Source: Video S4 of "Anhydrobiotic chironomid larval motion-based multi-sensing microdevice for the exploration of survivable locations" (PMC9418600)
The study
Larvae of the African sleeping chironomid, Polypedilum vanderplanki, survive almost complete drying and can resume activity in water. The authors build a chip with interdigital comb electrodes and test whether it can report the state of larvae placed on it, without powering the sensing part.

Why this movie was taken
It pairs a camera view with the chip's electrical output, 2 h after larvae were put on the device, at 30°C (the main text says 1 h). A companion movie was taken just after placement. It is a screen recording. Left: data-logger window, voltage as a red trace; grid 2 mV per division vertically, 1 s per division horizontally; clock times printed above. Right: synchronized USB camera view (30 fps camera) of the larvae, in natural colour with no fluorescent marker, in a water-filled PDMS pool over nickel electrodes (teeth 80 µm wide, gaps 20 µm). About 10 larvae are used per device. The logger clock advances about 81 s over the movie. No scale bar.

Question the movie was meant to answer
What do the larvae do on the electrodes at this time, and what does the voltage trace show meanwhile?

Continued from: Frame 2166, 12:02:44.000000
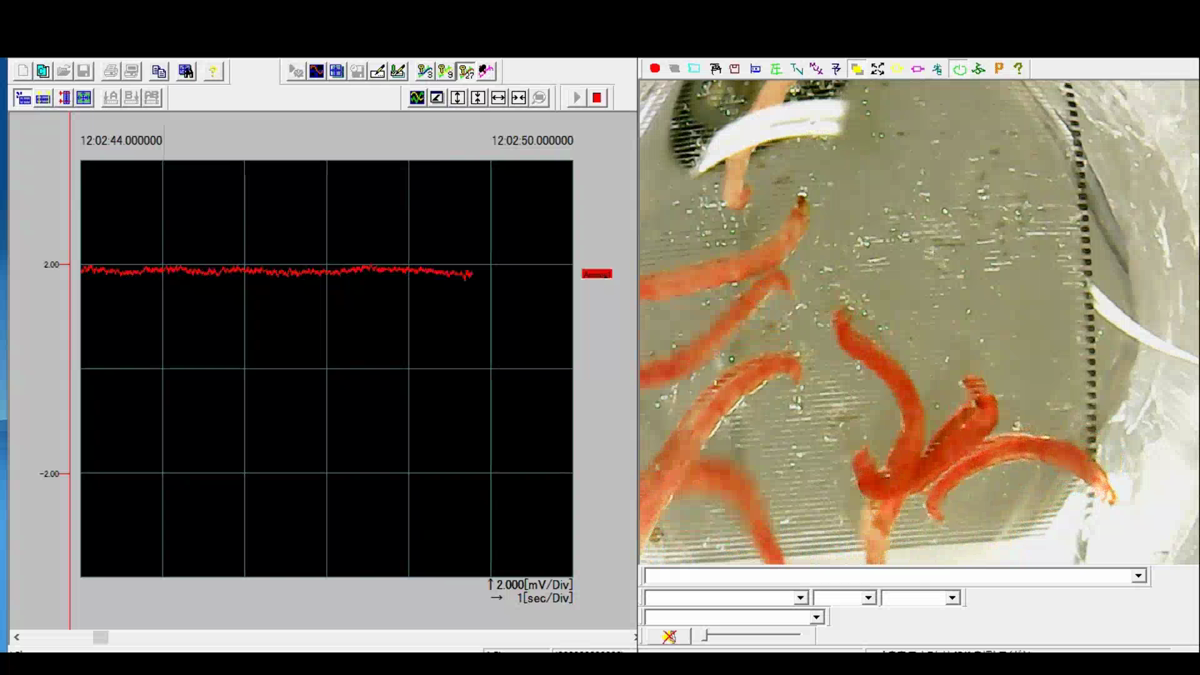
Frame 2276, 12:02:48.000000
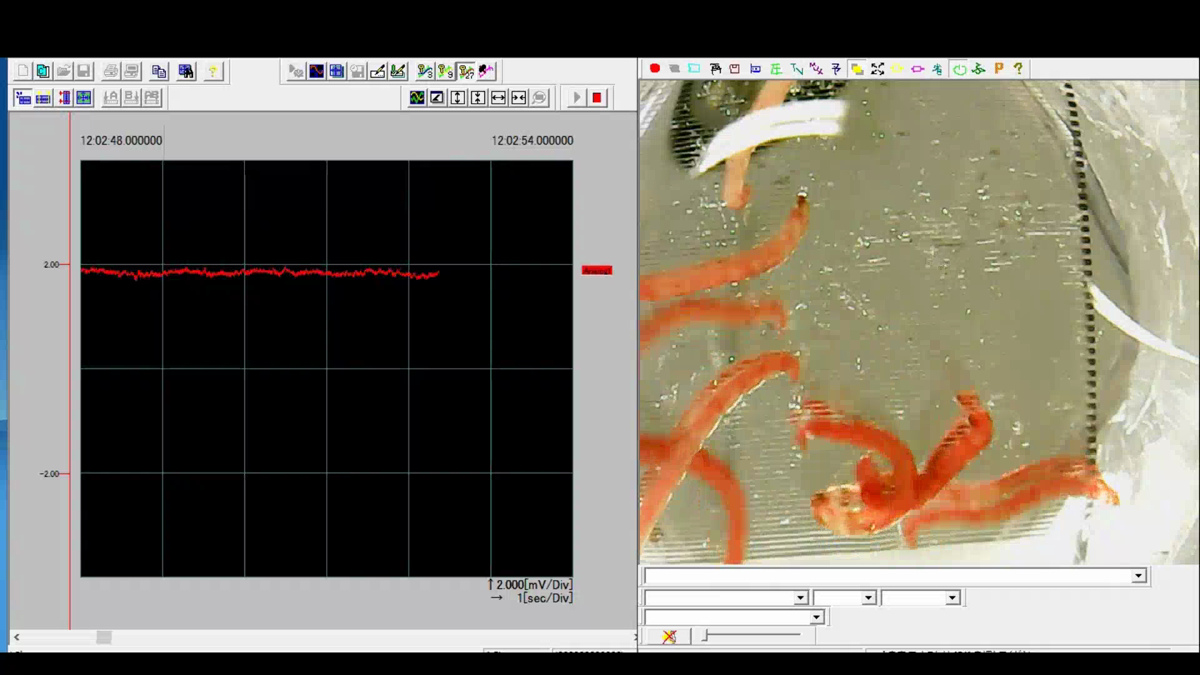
The lower larva reaches and probes for about three seconds, then folds fast. Its body extends almost straight, leans with the tip hooked, straightens again, and within the last half second or so bows sharply, its tip swinging toward the slow neighbour. Sustained tone with haemolymph pressure probably holds the reach, and strong shortening along one body wall makes the fold. A striped red copy beside the folded tip is probably its mirror image in the electrode teeth, so the tip swings above the metal rather than along it.

Its pale end curls up together with its red body, while the larva below keeps its U shape with a red hook at one end. The dark tip of the pale end might be a head capsule.

The right-hand larva alternates between arch and flatter line, its outer end still at the border, while the left-edge larva drops away from the dark-tipped one, which, like the slow neighbour, hardly moves.

The voltage stays near 1.85 mV with ripples of about 0.1 mV and dips just below 1.8 mV around the start of the fold, within the usual range, so even the fast fold leaves no distinct signal.

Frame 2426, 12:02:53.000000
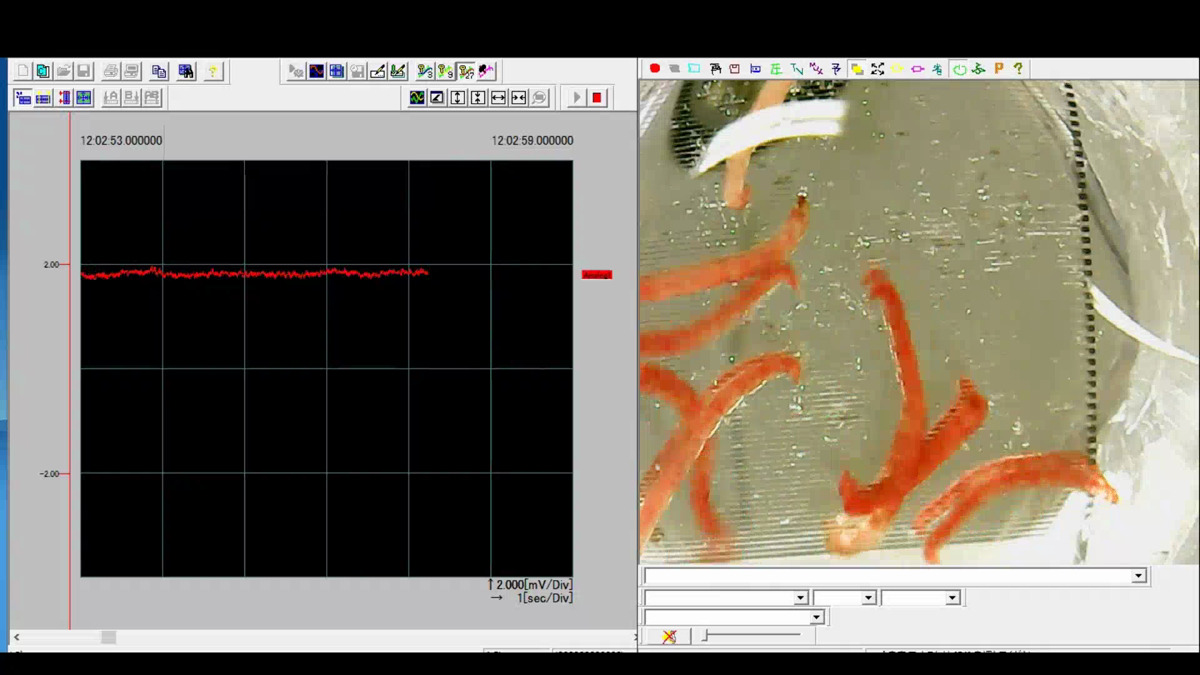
The lower larva recoils from its fold and returns to a sustained reach. Within about the first 1.5 seconds its bow opens and its free tip swings away from the slow neighbour, while the pale end uncurls into line with the body. The body then stays long, only shifting from a lean to nearly upright, as the pale end remains almost in place. Release of the shortened wall plus contraction opposite would unfold it, with haemolymph pressure keeping it stiff; a held base is likely, though no proleg grip is resolved.

The larva below keeps its short hook but draws its other arm toward the lower larva, then swings it out again, so its U is adjustable. The right-hand larva alternates between single and doubled outlines as it moves. If the second outline is its mirror image in the metal, as the stripes suggest, the body is moving relative to the electrodes beneath it while its outer end holds. The left-edge larva repeatedly rises toward the dark-tipped one, which, like the slow neighbour, stays still.

The voltage holds near 1.8 mV, with ripples of about 0.1 mV, so the unfolding leaves no distinct signal.

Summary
Sleeping chironomid larvae bend by shortening muscles on one side of a haemolymph-filled body wall. Pressurised haemolymph stiffens the body and passes the force along it. At 12:01:32 about eight larvae are visible, plump and red. From 12:01:38 several repeatedly coil, hook, straighten and wave; the central larva beats about 1.2 times a second until 12:01:47, and the lower larva's pale end swings at a similar rate around 12:01:57. Others pivot about an end that stays put; the right-hand larva's outer end stays near the electrode border throughout. The central larva relocates at about 12:02:03. The lower larvae then overlap and jostle one another, with fast bowing near 12:02:16, a tight coil near 12:02:25 and longer holds from 12:02:27. At the end the lower larva holds an extended reach. The dark-tipped pale larva barely moves, and the slow neighbour moves only occasionally. The voltage drifts from about 2.1 to 1.8 mV, mostly with ripples of about 0.1 mV. The clearest transients, of about 0.2 mV, fall near 12:02:13 and 12:02:20 on the logger's time axis, and each lasts half a second or less.

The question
Most larvae are active, bending, reaching and sometimes shifting position, while one or two stay nearly still. Meanwhile the voltage stays at 1.8–2.1 mV, with small ripples and slow downward drift. The behaviour is answered clearly: compare 12:01:32, 12:01:55, 12:02:16, 12:02:27 and 12:02:53. Whether the voltage reports motion is answered in part. Single movements are poor predictors: a coil near 12:02:25 leaves the trace flat, whereas a fast bow, one of several similar bows and a shift of the whole cluster coincide with changes of 0.1–0.2 mV. Over the whole movie, however, voltage swings tend to be larger when the larvae move more (correlation about 0.25, more than time-shifted comparisons give). Ripples between 0.5 and 2 per second are about four times larger than in the companion recording, where the just-placed larvae are dark, shrunken and almost motionless and the voltage lies near 0–0.2 mV. The ripples are strongest near one per second, close to the bending rate. A weak contribution from movement is therefore likely. The steady 2 mV and the drift cannot be assigned, because water and electrode chemistry may also have changed between the two recordings and there is no larva-free trace here.

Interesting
First, the paler larvae move least. They may carry less haemoglobin, be less fit, or be incompletely recovered if previously dried. The association is moderately clear but rests on few animals, and lighting affects colour. Measuring haemoglobin absorbance and tracking each larva's movement and survival would test it.

Second, some larvae swing around a stationary end for many seconds. This suggests that they anchor, probably with prolegs, and search with the free end. The pivoting is clear; the grip is not. Higher magnification, or comparing smooth and textured floors, would test it.

Third, raised body parts seem to show striped mirror images in the nickel teeth, clearest in the right-hand larva from 12:02:13 and the lower larva's folded tip at 12:02:48. Much of the bending may therefore happen above the metal, which could explain why large movements give small or no signals. A side-view camera, synchronised with the voltage and with a single larva on the chip, would show whether height above the electrodes sets the signal.

